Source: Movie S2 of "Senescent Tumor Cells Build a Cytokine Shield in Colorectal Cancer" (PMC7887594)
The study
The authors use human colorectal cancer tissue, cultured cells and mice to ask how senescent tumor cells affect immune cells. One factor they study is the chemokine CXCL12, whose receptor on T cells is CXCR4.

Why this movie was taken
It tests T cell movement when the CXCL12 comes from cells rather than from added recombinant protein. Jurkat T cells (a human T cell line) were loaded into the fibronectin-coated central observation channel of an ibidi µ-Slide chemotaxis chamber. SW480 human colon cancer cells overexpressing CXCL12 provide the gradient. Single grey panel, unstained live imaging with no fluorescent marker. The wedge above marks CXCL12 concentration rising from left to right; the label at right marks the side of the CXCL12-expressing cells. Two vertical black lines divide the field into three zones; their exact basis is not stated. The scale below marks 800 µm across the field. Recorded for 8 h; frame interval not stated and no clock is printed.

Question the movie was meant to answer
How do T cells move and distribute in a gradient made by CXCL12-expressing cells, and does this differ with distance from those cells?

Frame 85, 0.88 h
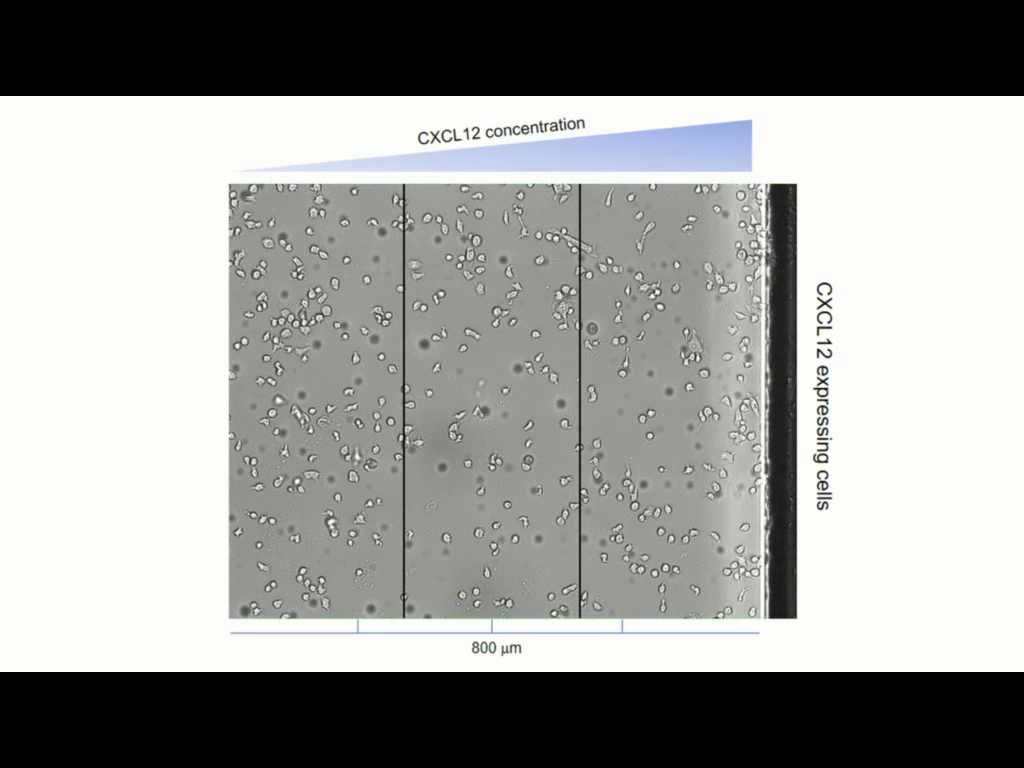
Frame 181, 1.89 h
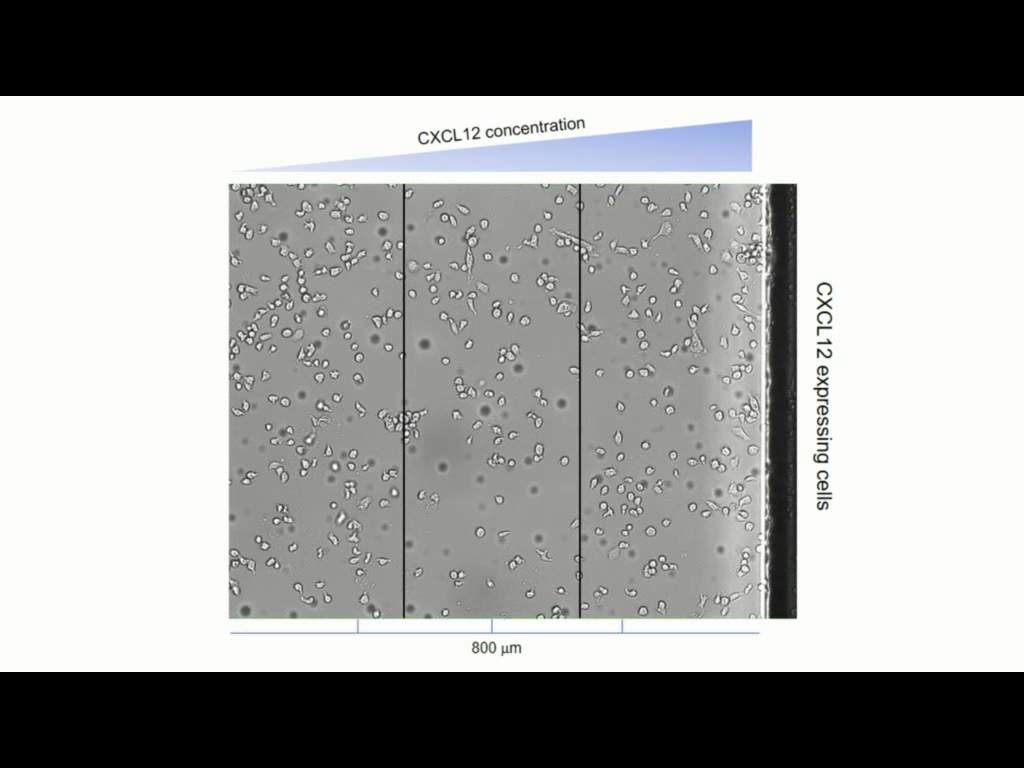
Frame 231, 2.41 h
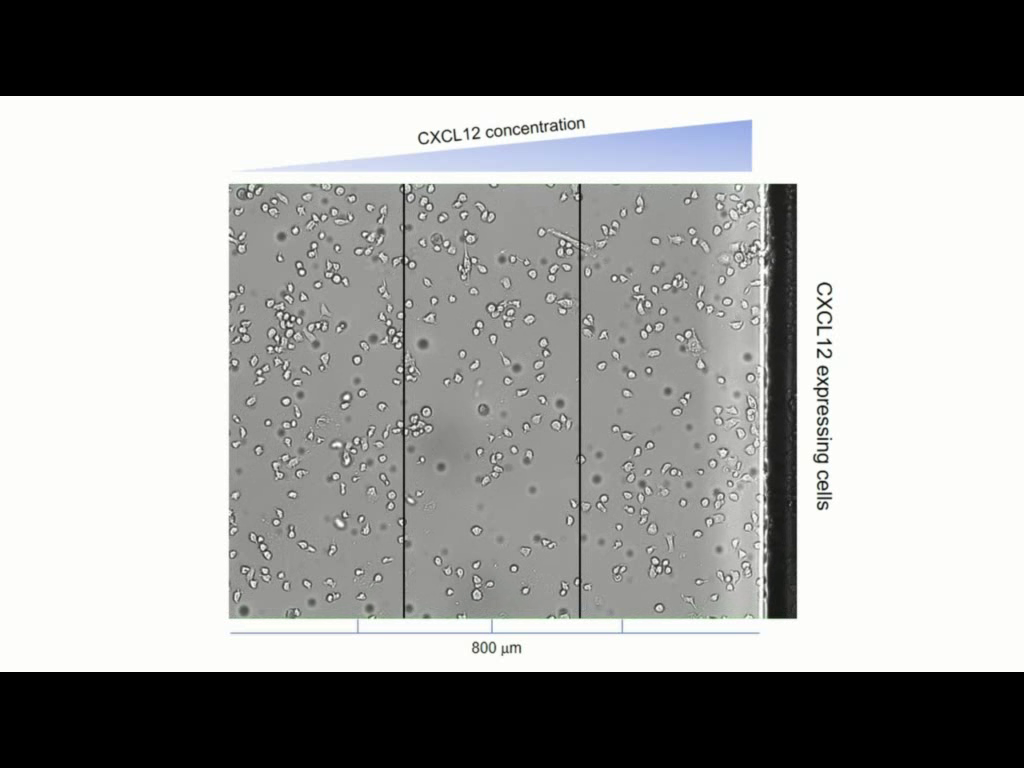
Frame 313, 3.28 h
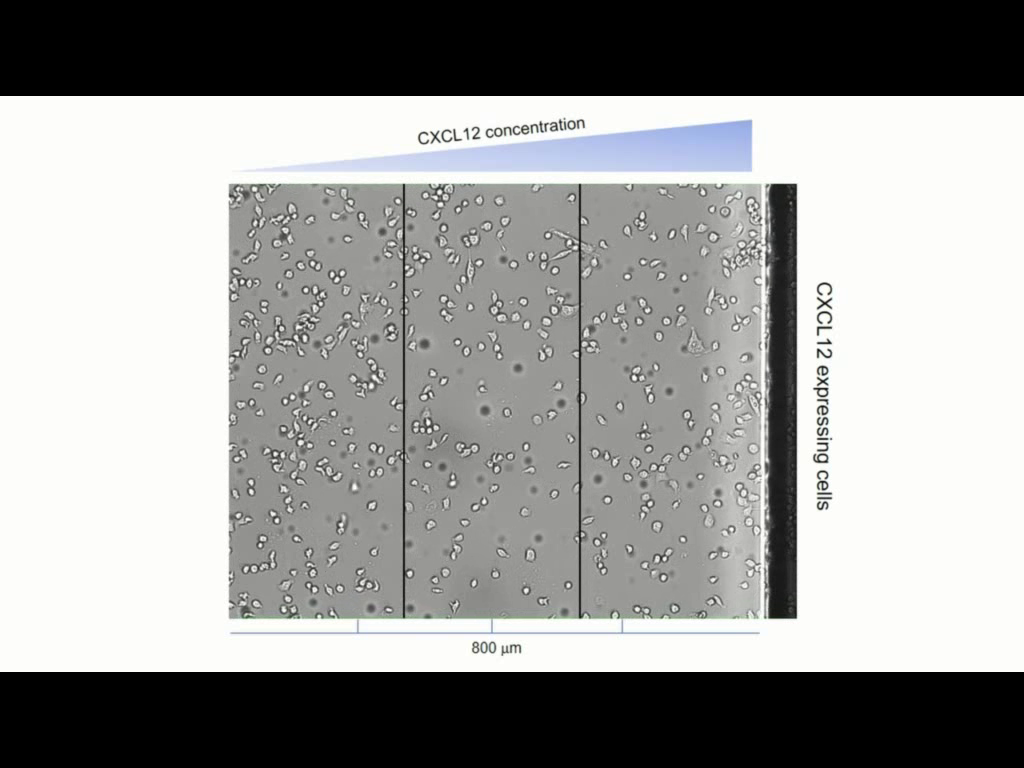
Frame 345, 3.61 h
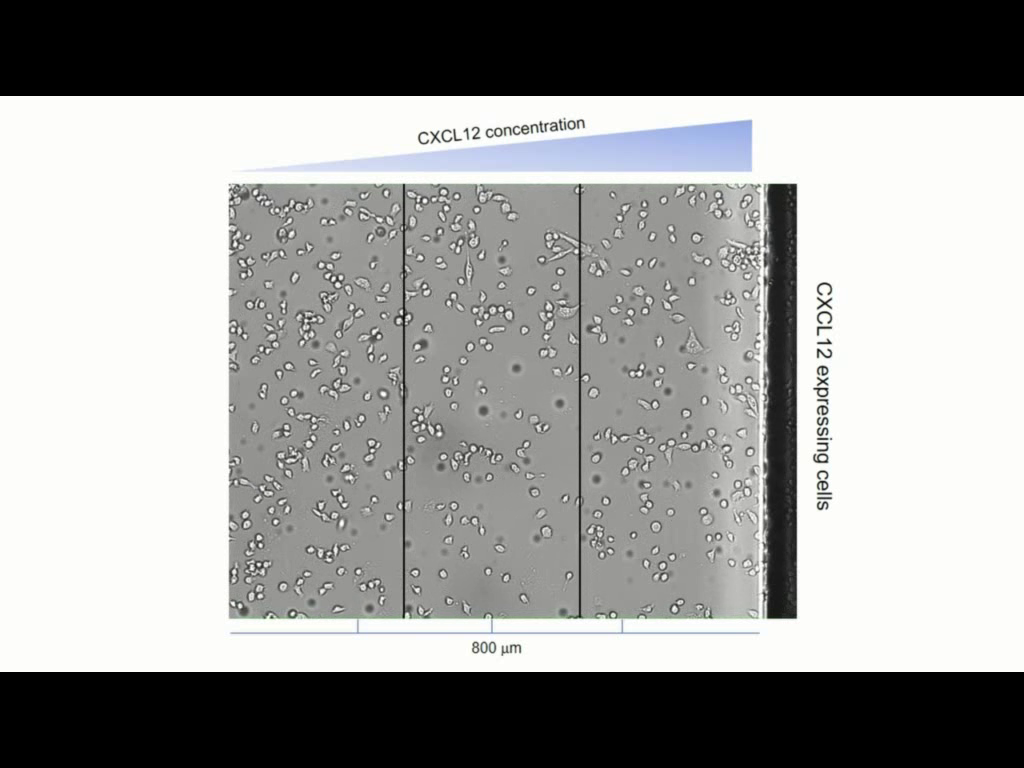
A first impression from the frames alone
T cells lose direction first beside the source, and the loss later reaches the other zones; only near-source cells also slow down. Seen: the notes' step measurements show similar drift toward the source in all zones at 0.88 h (about 0.6 µm/min). Near-zone drift fades from about 2.4 h and is almost absent after 3.3 h. Middle- and far-zone drift peaks near 2-3 h, then declines to about 0.3-0.45 by 7.96 h. Far cells keep their crawling speed (about 2.7 µm/min), while near cells fall to about 1.2. Inference: direction sensing and motility come apart in time and space. CXCL12 that keeps accumulating could progressively saturate or internalise CXCR4 from the source outward, with a second high-dose effect such as stronger adhesion slowing the near cells. A gradient flattening over time, or ligand depleted by the growing T cell population, would explain lost direction but not slowing.

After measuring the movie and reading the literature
T cells lose their way near source first
In one movie, T cells throughout the chamber first crawl toward cancer cells releasing the attractant CXCL12, but over eight hours those nearest the source lose most of their heading and also slow down, while those farthest away keep both.

The boldest claim I first made did not survive its test. I proposed that T cells lose direction according to how long they have stayed near the source, because late newcomers still head for it. Newcomers do, for example 23 of 29 with net movement toward the source against 66 of 102 cells tracked from inside the zone. But selecting cells that have just crossed a line favours right-moving cells anywhere, and the near-zone excess does not significantly exceed that at virtual boundaries (0.21 [-0.05,0.45] against far, 0.16 [-0.10,0.42] against middle). Residence time is therefore an open idea.

What stands is the time course in this one movie. At 0-1.5 h all zones chemotax: 57 of 61 near tracks, 62 of 77 middle and 91 of 121 far have net drift toward the source. At 6.5-8 h the near share is 48 of 74, against 139 of 181 and 269 of 336. Mean near drift falls from 0.68 to 0.13 µm/min, middle from 0.58 to 0.34, and far stays at about 0.5. Both halves of the field show the near fall. So the near zone is not blind from the start, and loss begins there; it does not clearly reach the far zone by 8 h.

Slowing is graded, not confined to near cells: near 1.29 to 0.76, middle 1.20 to 0.91, far almost unchanged. Slow near tracks rise from 6 of 61 to 21 of 74, yet moving near steps also lose heading, so stopping alone is not the answer.

Cause is untested here. CXCL12 building up until receptors saturate or CXCR4 is desensitised is likeliest, and the source paper shows CXCR4 loss at high dose. Flattening, and sorting of unresponsive cells, remain. In Movie S1 one of two 50 ng/ml panels shows a near-first fade without slowing, the other does not, and the 1000 ng/ml panels have no drift from the start. That a normally attractive dose can fade too speaks against a purely high-dose account.

The paper already says that cells lose directionality near the source. Fig 4C pools 13 tracks per zone over time, hiding the early chemotaxis. PMC7231302 reports Jurkat saturation at high CXCL12 without slowing; PMC4409393 models receptor loss in time and space. What is new is a measured time course and graded slowing in one movie: a new case of a known kind.

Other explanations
Within the family: simple saturation by local concentration (0.3) versus lasting desensitisation or internalisation (0.3). Newcomers that keep heading lean to the latter, but the controlled contrast is not significant.

Gradient flattening or ligand depletion (0.15). For: the near-first fade without slowing in one 50 ng/ml panel. Against: far drift persists and slowing is not predicted. No gradient was measured.

Sorting: sticky or unresponsive cells build up near the source (0.15). For: slow near tracks rise from 6 of 61 to 21 of 74, and mobile newcomers are more directional everywhere. Against: moving steps near the source also lose direction. Short tracks leave this open.

Other SW480 products, nutrients or light damage (0.07). Not excluded, especially for slowing; the wanted control is not filmed.

Wall, crowding, stage or tracking artefact (0.03). Wall strip excluded, x registration stable, both field halves agree, isolated near cells fall from 0.80 to 0.15.

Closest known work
All read by passages, not whole. Nearest: PMC7231302 (opened). Same: Jurkat cells on fibronectin in a CXCL12 gradient lose directedness at 75 nM average versus 25 nM. Different: imposed stable gradient; motile share and speed unchanged; no spread in time.

PMC7887594 (source, opened): same movie; place-dependent loss and CXCR4 mechanism already stated.

PMC4409393 (opened): model in which rising CXCL12 lowers cell receptor number over time and position; no such migration measurement in the passages read.

PMC7066204 (opened): saturation defeats imposed gradients; Dictyostelium and simulation.

PMC3064588 (opened): CCR7 desensitisation can randomise or repel T cells.

PMC8033042 (opened): dendritic cells lose direction toward CCL19 over about 6 h as the gradient flattens, a direct precedent for the flattening rival.

PMC8794816 (search result only): dimeric CXCL12 suppresses human T cell motility; a lead for slowing.

Left as new: the measured time course here, namely equal chemotaxis at first, near-first loss over hours, and graded slowing, in one movie.

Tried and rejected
My first submission claimed that newcomers keep their heading for about an hour and that post-crossing decline was absent in the far zone. Withdrawn: it cited far boundaries 80 and 220 µm, but 150, 300 and 370 µm also decline (0.74 to 0.44, 0.69 to 0.28, 0.53 to 0.16), and the newcomer contrast against virtual boundaries includes zero. The per-boundary newcomer difference excluded zero at 3 of 4 boundaries with a 120-µm window but only 2 of 4 with 80 µm. An earlier n = 5-6 newcomer test was biased. Halos of out-of-focus spots were masked and a stricter threshold used. Image correlation was too erratic to rely on. Movie S1 step lengths depend on detection threshold.

